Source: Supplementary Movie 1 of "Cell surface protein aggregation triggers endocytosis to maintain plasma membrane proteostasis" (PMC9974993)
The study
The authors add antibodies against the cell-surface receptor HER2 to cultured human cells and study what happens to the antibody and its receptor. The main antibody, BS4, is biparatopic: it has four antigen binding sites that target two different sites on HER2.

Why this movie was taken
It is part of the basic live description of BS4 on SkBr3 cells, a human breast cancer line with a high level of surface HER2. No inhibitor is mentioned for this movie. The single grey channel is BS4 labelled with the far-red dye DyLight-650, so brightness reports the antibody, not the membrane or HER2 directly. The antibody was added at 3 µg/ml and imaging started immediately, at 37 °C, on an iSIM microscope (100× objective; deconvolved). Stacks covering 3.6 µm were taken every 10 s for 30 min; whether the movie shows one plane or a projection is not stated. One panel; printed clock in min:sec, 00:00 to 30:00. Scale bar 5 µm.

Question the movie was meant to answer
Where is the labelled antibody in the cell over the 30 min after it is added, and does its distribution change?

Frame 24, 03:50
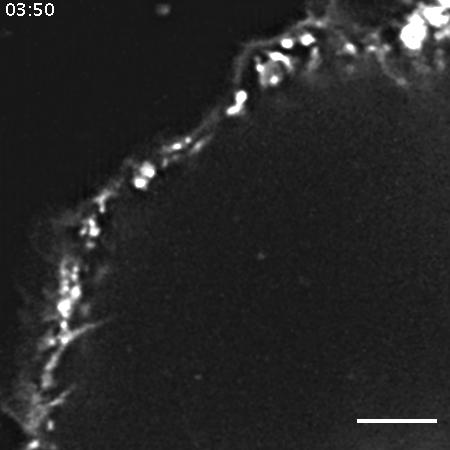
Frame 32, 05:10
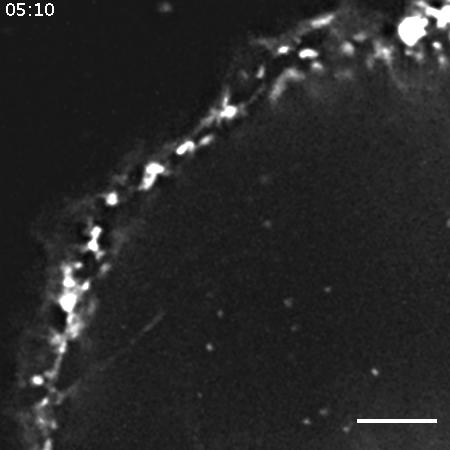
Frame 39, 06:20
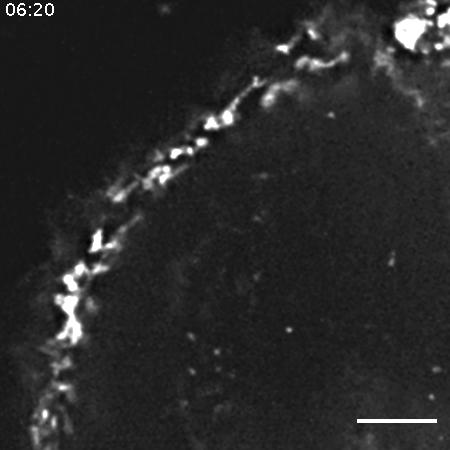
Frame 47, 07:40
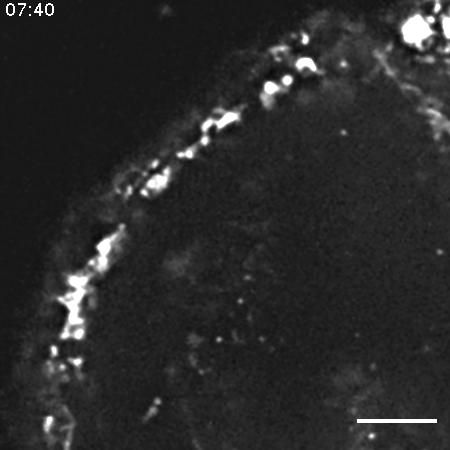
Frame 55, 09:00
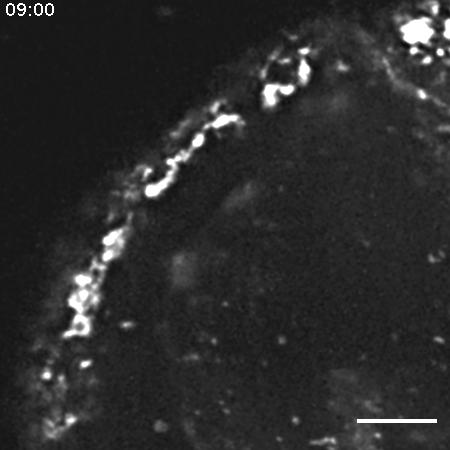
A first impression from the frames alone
BS4 may zip membrane folds to each other: rods and bars interconvert with loops that are bright at the seams and dim around the lumen. Seen: label often forms linear elements instead of isotropic spots, such as the bar at 01:20, the 4–5 µm rod at 10:30, and the rods at 23:00. These convert to and from loops: ring at 08:30 to rod at 10:30, rod at 24:50 to nearly 2 µm ring at 26:20, then compact spot at 27:20. The bright parts lie where two outlines seem to meet, and the outline around the dark lumen is dim. Known: HER2 is enriched on ruffles, and one BS4 can hold several receptors. Inference: besides bridging receptors within one membrane, BS4 may bridge receptors on two facing membranes (a ruffle and the cell body, or two ruffles). It would zip folds shut, trap pockets between seams and promote self-engulfment. This one mechanism could explain ruffle collapse, rods, loops, persistent caps and the fluid-sized compartments. Alternative: ordinary ruffling and macropinocytosis carrying cross-linked clusters.

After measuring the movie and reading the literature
Antibody bars and rings look like ordinary macropinocytosis
A cross-linking antibody against HER2 forms bright bars and rings where the cell edge folds and takes in fluid, but neither of two bar-ring conversions checked shows facing membranes being glued together, and the test that could prove it was never done.

The first reader proposed that the tetravalent anti-HER2 antibody BS4 glues facing membrane folds, giving bars that open into rings and close again. The tests that would decide this, EM of the bars and monovalent labelled Fab, are not in the material. What can be checked mostly goes against it.

The shapes are real. Bars several micrometres long are an early feature and give way to compact spots. Dim outlines surround dark lumens, with a bright part at least 3.6-6.2 times the dim wall in 5 of 9 ring measurements; four were unusable and the bright parts are clipped.

The conversions are weaker: 0 of 2 shows a seam growing until a loop closes. In the first, the rod was already the ring's inner arm. The outer arm came nearer while the rod brightened, as zippering predicts, but faded without resolved merger and the rod broke up within about a minute. In the second, a ring is present just before and twenty seconds after the 'rod', and the 'new' two-micrometre ring spans a gap present throughout.

Other movies favour ordinary macropinocytosis. In Movie 6 antibody lines lie on marked membrane folds, and one fold becomes rings and then antibody clusters. Folds occur in both antibody-free fields. Bars recur in 2 of 4 other BS4 movies and, fewer, in one WGA field. The paper shows dextran-filled rings and closing cups, stills of these very rings, and short BS4 rods with a PIP3 sensor placed by the text at ruffles. Its text does not discuss bars or gluing in the passages read.

Some results went the other way. Antibody brightens at cell contacts, though slow access could explain it. In one Movie 2 field, membrane folds at the margin last longer after BS4 in 3 of 3 regions, while four control regions hardly change and colour crosstalk is negligible. This qualifies the paper's statement that membrane movements are unaltered. But antibody-poor pixels slow as well and the effect is weaker early, so it does not point to gluing; without a mock second recording, time or light exposure is as likely.

Known work covers the shapes: trastuzumab induces HER2-rich circular ruffles in the same cells, another biparatopic antibody makes HER2 caps, and langerin truly zips membranes into rods. I put ordinary ruffling with clustered receptors at about 80%, optical-section effects alone at 12% and zippering at 8%.

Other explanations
Trans-membrane zippering by BS4: about 8%. For: seams at least 3.6x the outline; cell contacts brighten (main p95 65 to 169; Movie 8 96 to 186); GFP folds at the margin persist longer after BS4 in 3 of 3 margin regions of 1 field (60 s/10 s autocorrelation 0.35 to 0.59, 0.32 to 0.55, 0.28 to 0.44). Colour crosstalk does not explain this: GFP-negative cell r 0.09-0.16, slope 0.01-0.02; regressing out BS4 leaves 0.60, 0.53, 0.44; four control regions change little (0.88 to 0.84, 0.87 to 0.91, 1.02 to 1.00, 0.85 to 0.86). Against: the slowing also occurs in BS4-dim pixels (0.32 to 0.49, 0.39 to 0.49, 0.24 to 0.43) and is smaller at 3-10 min, when surface antibody is higher (0.36 to 0.43, 0.35 to 0.41, 0.26 to 0.38), so time on stage, bleaching, light exposure or HER2 signalling fit as well, and there is no mock second recording. 0 of 2 conversions closes. Contact rise may be slow antibody access. Between two sealed vesicles lies cytosol, which BS4 cannot reach (established topology).
Z-section, rotation or deconvolution alone: about 12%; likely contributor in conversion (b), but bars persist many frames in 3 BS4 fields including the main one.
Non-specific multivalent cross-linking: WGA bars are fewer (elongated fraction 0-0.20 against 0.15-0.29, one field each); it cannot separate within-membrane from between-membrane binding.

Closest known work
PMC9974993 (source; opened): same rings, cups and clusters; no bar-ring analysis or membrane gluing found.
PMC5601125 (opened, passages): trastuzumab, a conventional bivalent antibody, induces HER2-rich circular dorsal ruffles in SK-BR-3, peripheral patches and rings; nearest for ring shapes. Fixed cells, no lumen or bar conversion in passages read; shows that HER2-rich rings need no biparatopic antibody.
PMC10011572 (opened, passages): zanidatamab gives HER2 caps on SK-BR-3 at 5-15 min; its 'trans' means two receptors, not two facing membranes.
PMC9259017 (opened, passages): langerin zips apposed plasma membrane into rod-like Birbeck granules up to a few µm; a real zippering precedent by EM, different receptor and no antibody.
PMC7551206 (opened): same type of antibody, passages say nothing on folds.
PMC5792463 (search result only): lectins joining artificial vesicles.
Left as new: only the live bar-ring rearrangements and, as a lead, slower margin ruffling after BS4 in one field.

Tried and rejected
Automatic ring centring: 4 of 9 failed or unreliable (f58, f132, f156, f159) and dropped. Seam/outline ratio as a count of membranes: unusable, clipped. Bar width: saturated and diffraction-limited. BS4/GFP ratio at late clusters: saturated. BS4-WGA elongation: threshold-dependent, one field each, ranges overlap. Contact brightening: confounded by access and focus. Colour crosstalk as cause of slower folds: tested and not supported; my first report's suggestion of crosstalk is withdrawn. Endosomal GFP as sole cause: weakened, since BS4-dim pixels slow too. Macropinosome tethering search: only general papers.

